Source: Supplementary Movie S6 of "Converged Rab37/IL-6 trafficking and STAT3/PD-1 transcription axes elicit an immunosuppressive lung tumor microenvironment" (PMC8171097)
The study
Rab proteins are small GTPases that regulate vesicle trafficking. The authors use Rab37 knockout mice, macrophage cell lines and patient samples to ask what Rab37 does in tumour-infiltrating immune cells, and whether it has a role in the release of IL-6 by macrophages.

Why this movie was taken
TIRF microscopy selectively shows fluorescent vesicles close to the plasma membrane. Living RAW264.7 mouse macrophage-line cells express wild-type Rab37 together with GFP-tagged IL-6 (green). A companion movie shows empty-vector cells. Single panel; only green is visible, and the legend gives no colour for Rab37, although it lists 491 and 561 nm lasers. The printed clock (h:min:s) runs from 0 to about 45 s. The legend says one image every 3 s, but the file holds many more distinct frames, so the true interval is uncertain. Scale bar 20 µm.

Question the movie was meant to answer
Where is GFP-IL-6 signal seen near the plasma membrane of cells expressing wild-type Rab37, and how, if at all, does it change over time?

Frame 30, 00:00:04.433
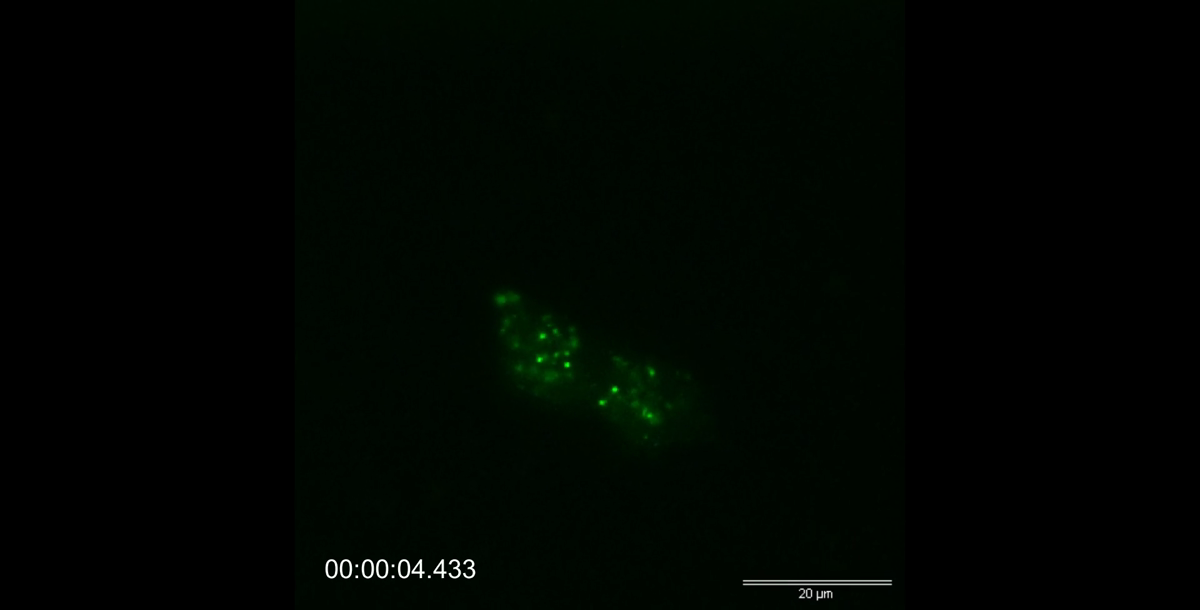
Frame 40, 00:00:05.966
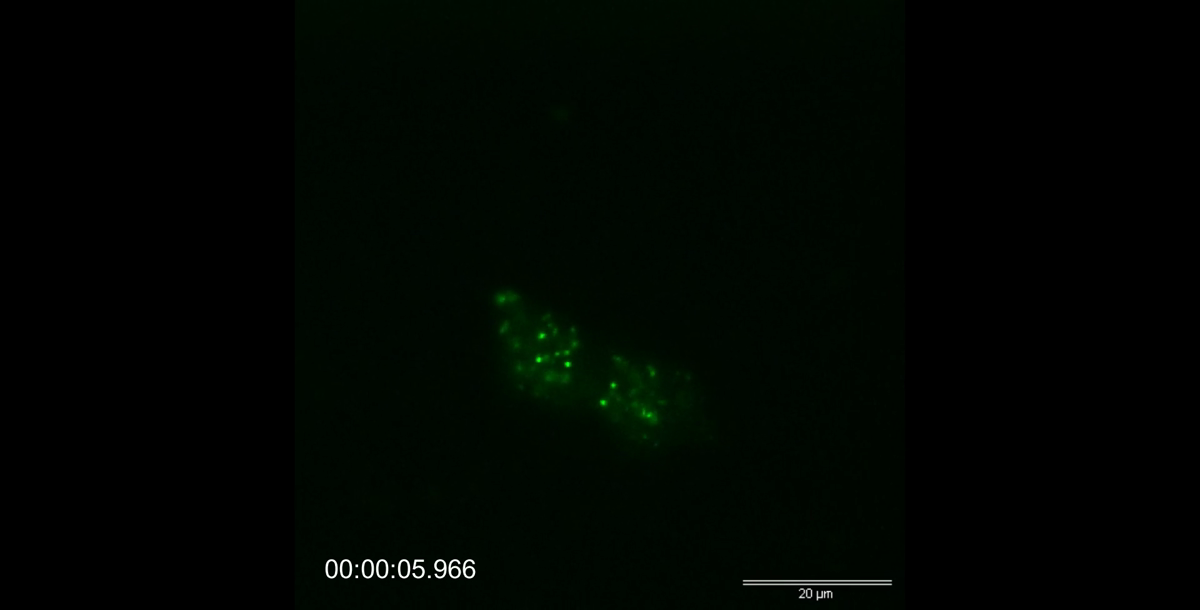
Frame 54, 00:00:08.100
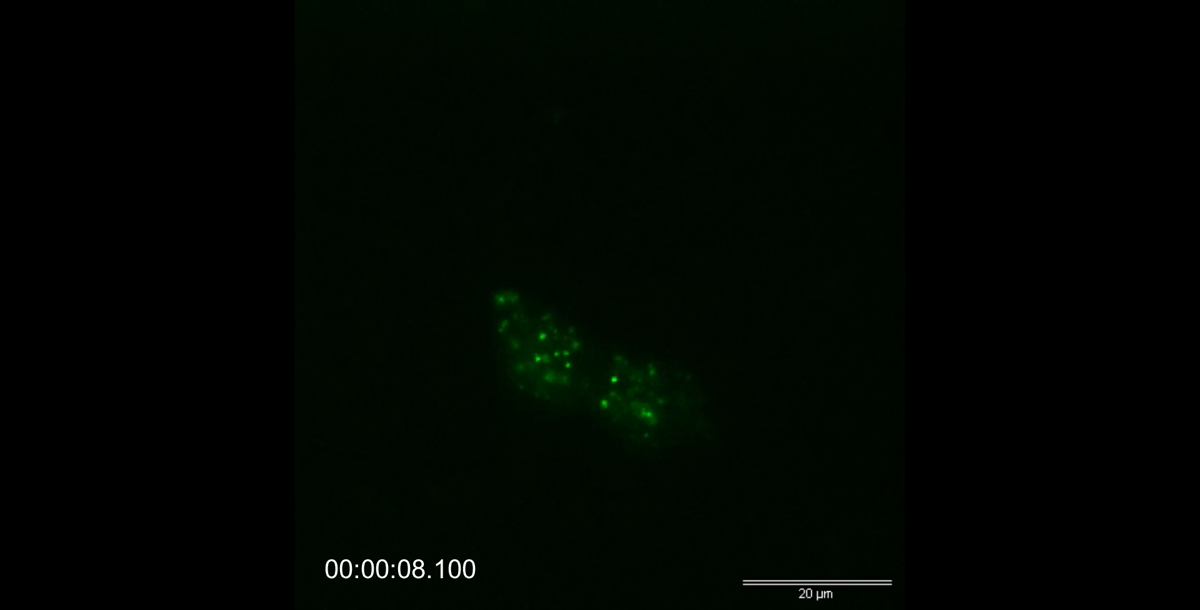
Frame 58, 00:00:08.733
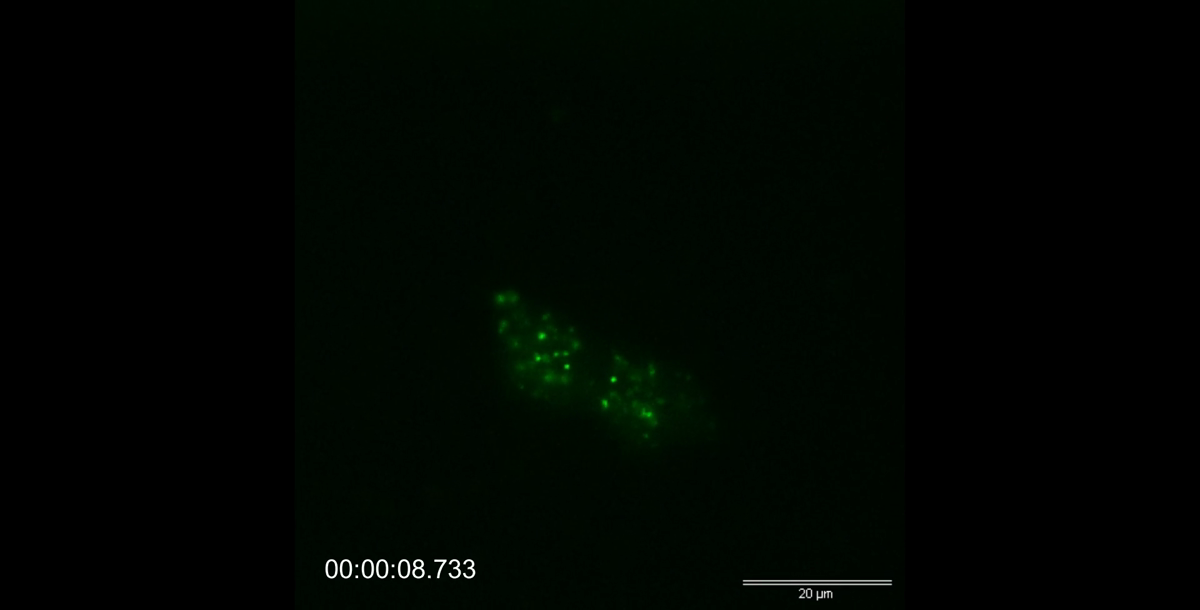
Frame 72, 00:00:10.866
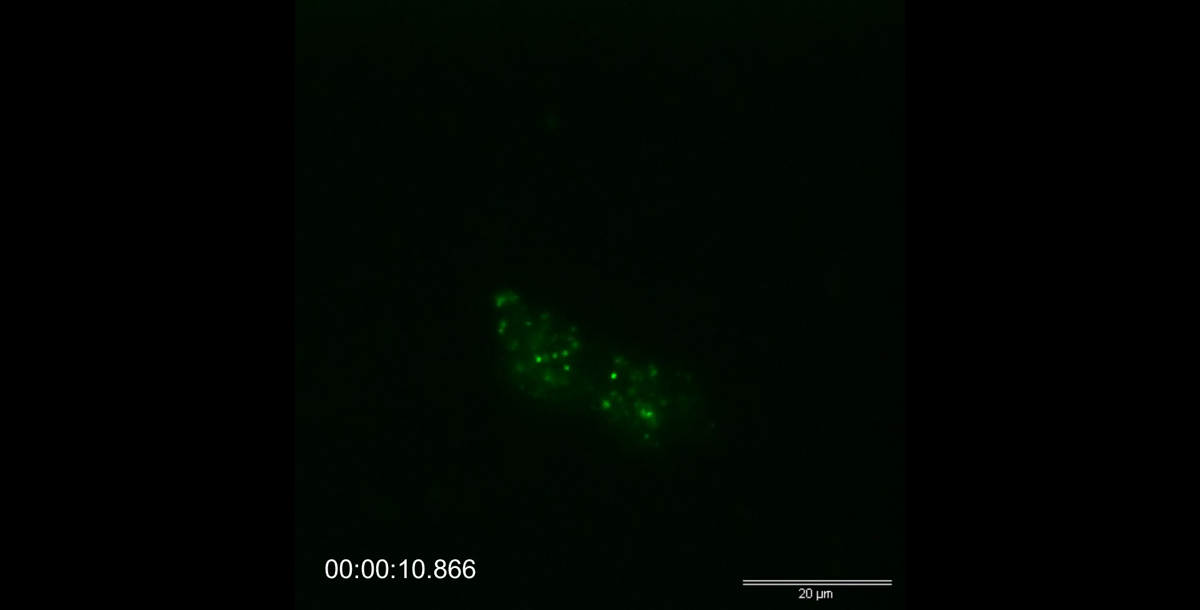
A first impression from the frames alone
One spot near the cell edge shows carriers repeatedly and is the origin of two separate runs. Seen in the close-ups: a punctum is visible at nearly the same place near the edge at about 2.4-11 s, 13.6-14.1 s, 32-33.6 s and 40-41 s, to within roughly 0.5-1 µm. The 13.6-16 s run and the 40-44 s run both start there and then follow different directions into the footprint. The notes describe these events separately and do not link them. Inference: it may be a preferred entry point into the membrane zone, such as a microtubule end, an adhesion-linked capture site or a gap in cortical actin, or a site where IL-6 is internalised or recycled. Membrane that lies locally closer to the glass could also make carriers visible there repeatedly.

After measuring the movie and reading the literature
Two IL-6 carriers appear at one spot
In one macrophage, two bright packets carrying the signalling protein IL-6 came into view at nearly the same place near the cell edge 28 seconds apart, but the other claimed visits look like one dim packet parked beside that place, and chance could explain the match.

First, what the claim needs and does not have. A preferred entry site requires more than two coinciding runs, clustering of appearances there, and a marker for microtubule ends, adhesions or membrane height. Clustering was tested and the crowded places lie elsewhere. Markers do not exist in these data. The control TIRF movie has too few moving puncta to serve as a comparison.

What is seen is narrower than reported. The first reader described four visits to one spot near the lower edge of the second cell. From the start to about 23 s a single dim punctum sits at the spot. It is resolved beside the first runner and a punctum is at the same place after the runner leaves, so there was no departure and return between 11 and 13.6 s. The faint spot at 32-33 s is most simply the same punctum, though it was undetectable at 24-28 s and identity is inferred.

The two runs are genuine. At 11.8 s a second punctum appears 0.9 µm outward of the resident, waits about 1.5 s and travels 4.4 µm up-left, with steps up to 2.8 µm/s. At 40 s another appears at almost the same coordinates, brightens and drifts 1.9 µm up-right. Brightening suggests both rose from deeper in the cell; that is inference.

These are two of nine newly appearing movers, in one of two cells. In raw coordinates their starts agree to under 0.1 µm, but correcting for cell movement gives anything from 0.05 to 0.64 µm, depending on how the correction is made. At about 0.5 µm, some pair among nine or ten such puncta would coincide by chance in 13-17% of cases; at 0.2 µm, in 2%. The pair was noticed first and tested afterwards. Haze shows no local maximum at the site, which argues weakly against membrane lying closer to the glass. Uptake, recycling and export cannot be separated, and nothing here demonstrates release.

The source paper most likely marks the first run, as arrow 6 in Fig. S2D. In the passages and figures examined it mentions neither the second run nor a shared origin.

The nearest known result is exocytosis at hotspots beside focal adhesions reached along direct tracks. IL-6 secretion in dendritic cells is partly polarised at the scale of the cell. What remains new is one unproven coincidence, most likely chance or ordinary reuse of a track.

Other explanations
1. Specialised capture or entry site (about 8%). For: start match in 2 of 9 movers. Against: chance 13-17% at a realistic tolerance; no clustering at the site; needs EB1/EB3, paxillin or actin markers, which cannot be tested here.
2. Membrane locally closer to the glass (about 15%). For: would reveal carriers repeatedly. Against: median haze falls smoothly outward (26 at y=435, 22 at 440, 15 at 450) with no local maximum. Weak, as haze includes out-of-plane light; no membrane dye.
3. Resident as source of both runs (under 5%). Against: run 1 is a separate spot 0.9 µm outward while the resident is visible. The resident did dim from about 40 to 25 afterwards, and it is not separately visible when run 2 appears, so this is not fully excluded.
4. Internalisation or recycling: untestable without a surface or endocytic marker; inward movement fits uptake as well as export.
5. Noise or compression (under 2%). Against: empty edge boxes never exceed LoG 8, versus 64% of images in the site box; that figure pools the resident, the runs and possibly neighbouring light.
6. Cell motion: shifts of about 0-4 px between the two onsets cannot be excluded and either create or hide a match.

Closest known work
PMC6605799 (opened, passages), nearest: exocytosis at hotspots next to focal adhesions, with carriers on direct tracks; cargos include TNFα. Same idea of preferred places; there HeLa cells, many events, paxillin marker and measured exocytosis.
PMC12579954 (opened, passages): IL-6-GFP in dendritic cells by TIRF; vesicles evenly spread, secretion partly polarised to one cell end. Same cargo and method; no sub-micrometre site in the passages read.
PMC8690922 (opened, passages): same group's TIRF of GFP-CHI3L1 and Rab37 in RAW264.7; horizontal and vertical movement, no sites in the passages read.
PMC3423385 and PMC8918791: abstracts only.
Left as new: only one two-carrier coincidence for IL-6 in a macrophage line, unproven.

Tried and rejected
Four separate visits: rejected; one resident explains the first and probably the third. Sub-0.1 µm precision: withdrawn after registration. Resident as origin of run 1: unlikely, since two spots are resolved. Site-specific clustering: not found; the cell-wide excess lies elsewhere and may be inflated by broken tracks (control S5 also shows 14 start pairs <3 px). The automatic tracker joined run 1 to the resident, so run 1 was followed by two-spot fits and nearest-bright detections, and added by hand to the mover counts.

